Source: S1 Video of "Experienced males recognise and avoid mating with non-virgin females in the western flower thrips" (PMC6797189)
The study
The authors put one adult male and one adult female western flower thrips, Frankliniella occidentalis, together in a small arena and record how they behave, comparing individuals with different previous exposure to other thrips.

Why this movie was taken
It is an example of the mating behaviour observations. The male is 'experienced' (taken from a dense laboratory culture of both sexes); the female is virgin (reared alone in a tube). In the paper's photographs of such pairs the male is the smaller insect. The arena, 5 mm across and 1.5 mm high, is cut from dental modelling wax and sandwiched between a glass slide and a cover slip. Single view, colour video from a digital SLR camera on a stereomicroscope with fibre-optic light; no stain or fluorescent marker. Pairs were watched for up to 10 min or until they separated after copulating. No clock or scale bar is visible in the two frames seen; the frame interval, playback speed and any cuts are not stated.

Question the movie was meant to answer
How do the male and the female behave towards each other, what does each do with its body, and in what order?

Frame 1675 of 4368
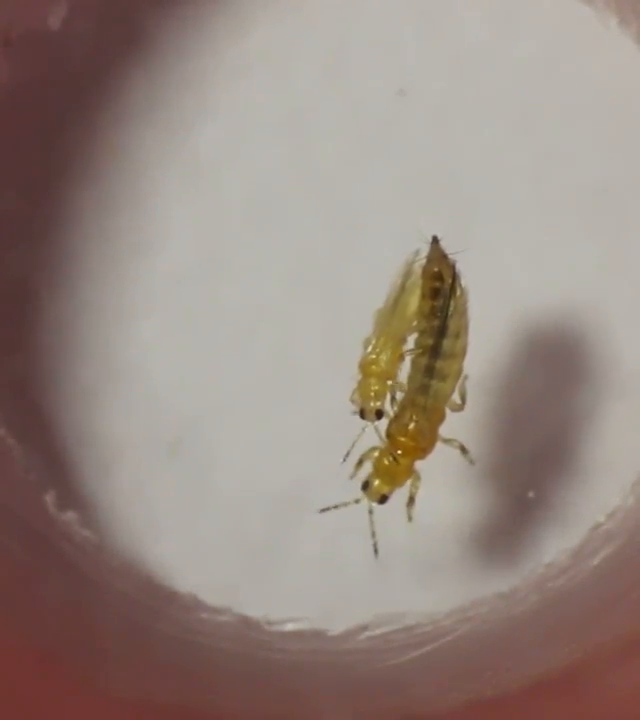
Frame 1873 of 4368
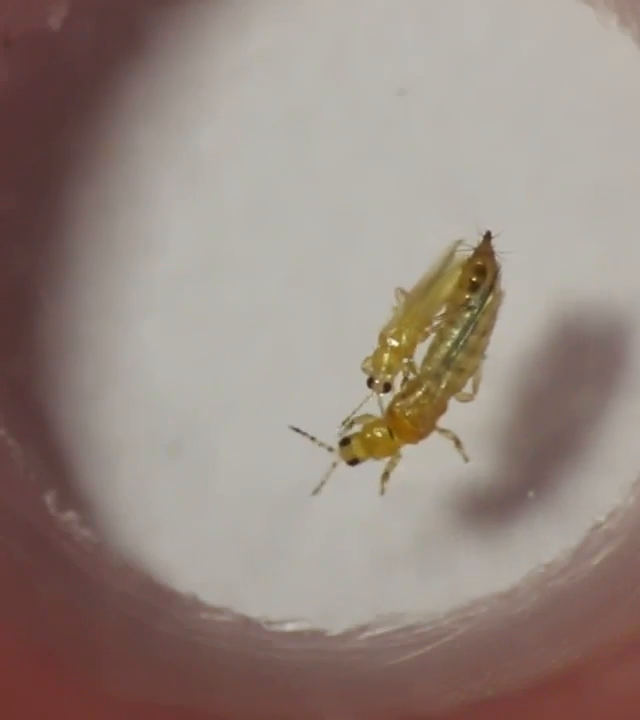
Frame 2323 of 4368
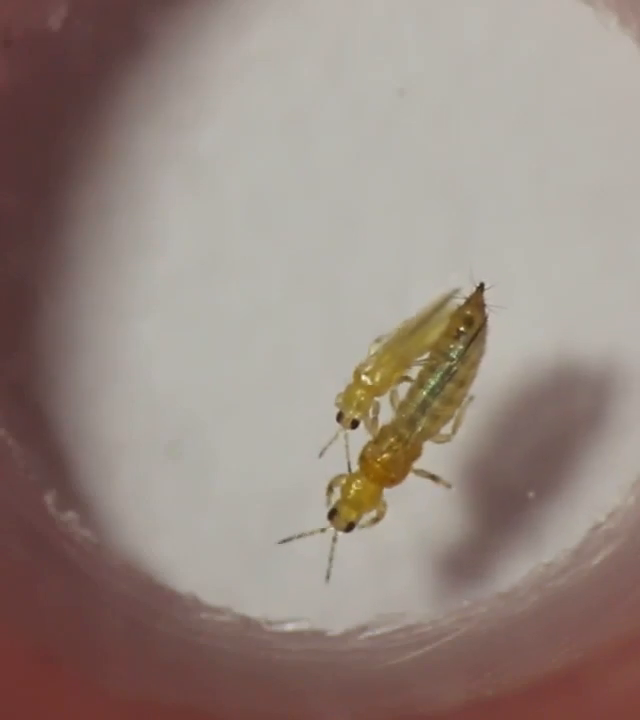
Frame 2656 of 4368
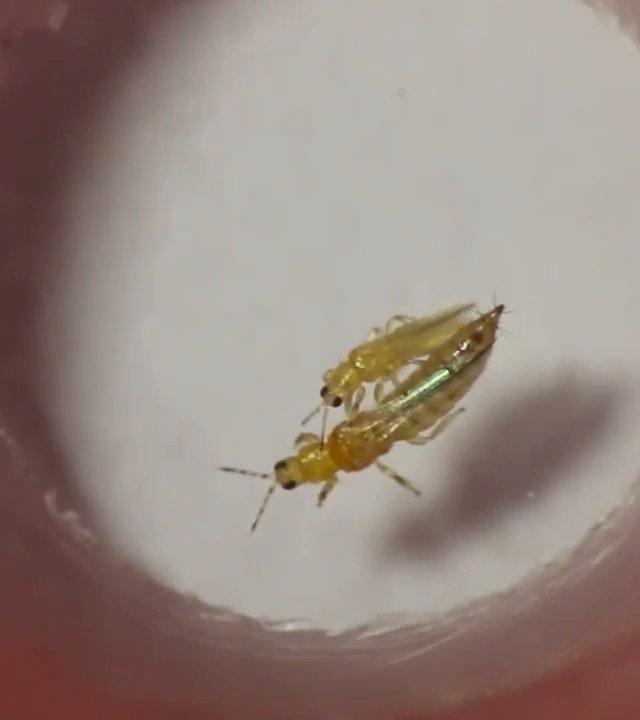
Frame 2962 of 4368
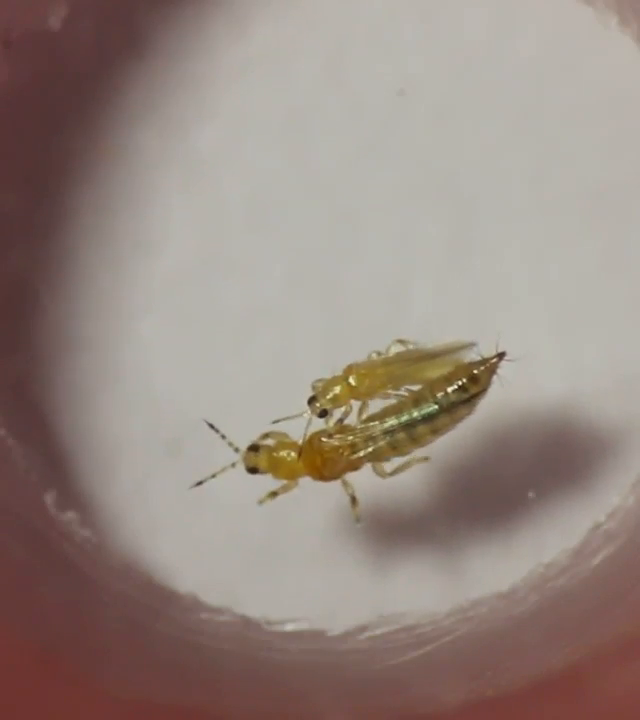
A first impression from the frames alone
The female's back-and-forth rocking adds up to a one-way turn of roughly 135-140 degrees, always toward the male's side. Seen: the notes treat her pivots as repeated reversals, and note 7 even argues against a sustained turn. Across the whole movie, though, her heading hardly changes until about frame 1500. It then moves round in one net direction, with partial reversals, through frames 1871, 2620, 2962, 3430, 3867 and 4213, and the male is always on the inside of the curve. Inference: a male attached at one side of her rear could act as an off-centre drag, so each attempt to step would steer her toward him. She could instead be turning actively toward him, or the wall could be redirecting her late in the sequence. The drag explanation would make much of the apparent restlessness a by-product of walking with a one-sided load.

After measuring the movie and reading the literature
Mating thrips female turns toward her attached male
In the one filmed pair, the female, nearly still for about the first third of mating, then rocks round by a net 141 degrees toward the male attached at her right side, but she was also following the curved arena wall and the timing does not look like his weight dragging her round.

This rests on one pair with the male on one side. The decisive tests (male on the other side, an unmated female, an inert load) cannot be run, because the paper has no other movie.

A female western flower thrips copulates with a smaller male joined at her abdomen tip and lying along her right side. The first reader noticed that her rocking adds up to one large turn toward him. That is right. Her heading changes only about 15 degrees from frame 249 to 1593, then 141 degrees net by 4281, with about 1 degree of tracking noise and a stationary camera. She turns 231 degrees toward him and 90 back; 20 of 27 hundred-frame blocks go his way. He is on her right in 346 of 349 frames. The bias is consistent within the film (block p 0.002-0.03). The paper places a behaviour at 6 s that matches frames near 145, so the turn takes nearly two minutes (inference).

The suggested cause is that he is an off-centre load that steers her when she walks. The measurements do not support it. Turning is uncorrelated or weakly negatively related to forward travel at every scale tried. Of the 141 degrees, 113 fall in steps with almost no net movement along her axis, and she pivots between thorax and tail tip. Forward steps do also turn slightly toward him, and friction during pivots cannot be excluded. In the first turn the head swings over before the hind body, and head rotation coincides with or leads body rotation by at most one sample. That suggests her own steering.

The direction has an ordinary alternative. She begins facing the nearby wall, then moves round the arena with the wall on her left and the male on the inner side. From frame 1873 her heading and her position round the arena advance together, about 115 and 94-123 degrees, and she turns more when her head is nearer the wall. But this is incomplete: the first 25 degrees are a turn on the spot, she still turns toward him when far from the wall, and the near-wall effect is partly circular. Male side and wall side predict the same sign and cannot be separated.

The source text, Fig 1 and Tables 1-4 report no turn or heading. They describe a calm female; this one moves for about two thirds of copulation. Related thrips papers mention a few steps or a move into a V, without direction. What remains new is a modest single-pair heading trace of uncertain cause. The authors' other recordings, scored for male side and wall side, would settle it.

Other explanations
1. Passive off-centre drag from the male, the first reader's idea (about 12%). For: the sign is right, he is coupled at her abdomen tip throughout, and she does turn to his side in forward steps too (19 forward steps, mean +0.8 degrees, 68% toward). Against: drag should turn her most when walking forward, but turn and forward displacement are uncorrelated or weakly negative (r -0.04 to -0.47, four time scales, three body points); the less-forward half turns more, 2.97 v 1.10 degrees per 40 frames. 47 of 69 steps with 8 px or less net axial movement hold 113 of the 141 degrees. Net turn to his side also occurs in 8-frame backward steps. She pivots between thorax and tip (+127 and -89 px/rad). He has legs of his own out to the side, so he may not be an inert load. Friction could still bias in-place pivots, so drag is disfavoured, not excluded.
2. The side of attachment biases her active pivots, or the male pushes or steers (about 25%). For: the turn bias persists far from the wall; her head is bent to his side almost throughout (median 20 degrees). Against: the same bend (21 degrees) is there while still, so it is partly posture; male leg forces are not measurable; no left-side case.
3. Chance accumulation of unbiased turns (about 12%). Within-movie p 0.002-0.03 argues against unbiased blocks, but agreement with male side in one pair is a 50% coincidence.
4. Camera rotation, drift or splice (<1%): rim fixed within 1 px.

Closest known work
Nearest opened: PMC8282879 (Megalurothrips sjostedti, passages): after coupling "the female moved away so that the pair formed a V-shape", then both usually stay still. Same: movement by the female while coupled changes pair geometry. Differs: no net turn, direction or side.
PMC8945011 (Thrips tabaci, opened at passages): male stays on her back or slides slightly onto her side; females usually still, "only some females made a few steps occasionally". Same: side position, occasional steps. Differs: no direction.
PMC6797189 (source, opened): same movie; no heading or side.
PMC4573522 (T. tabaci, opened at passages): durations only.
PMC3468593 (Drosophila in arenas, opened at passages): directional persistence plus wall attraction gives wall following; same candidate mechanism as my preferred one, different unmated animal.
PMC5009675 (Drosophila pachea one-sided mating, opened at passages): genital and position asymmetry; passages read do not treat turning.
Not opened, only abstract openings seen: PMC9409065 (beetle mating laterality), PMC13762135 (snake female pulling a coupled male).
Left as new: a heading trace of one coupled thrips pair, with a net turn to the male's side.

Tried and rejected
Automatic arena-circle fit in a check failed (it followed shading); replaced by a three-point rim circle, checked with other centres. Tangent numbers in a check discarded. Phase correlation for drift in a check gave spurious sideways shifts; replaced by template matching. Head-bend angle against turn rate gave an apparent turn-before-bend order (r 0.49 at -24 frames); this compares a position with a rate, so rate against rate was used instead. Male-side pixel count is unreliable before 1540, where bodies overlap. Tracking after 4290 not used. A pure wall explanation was tested and found incomplete.

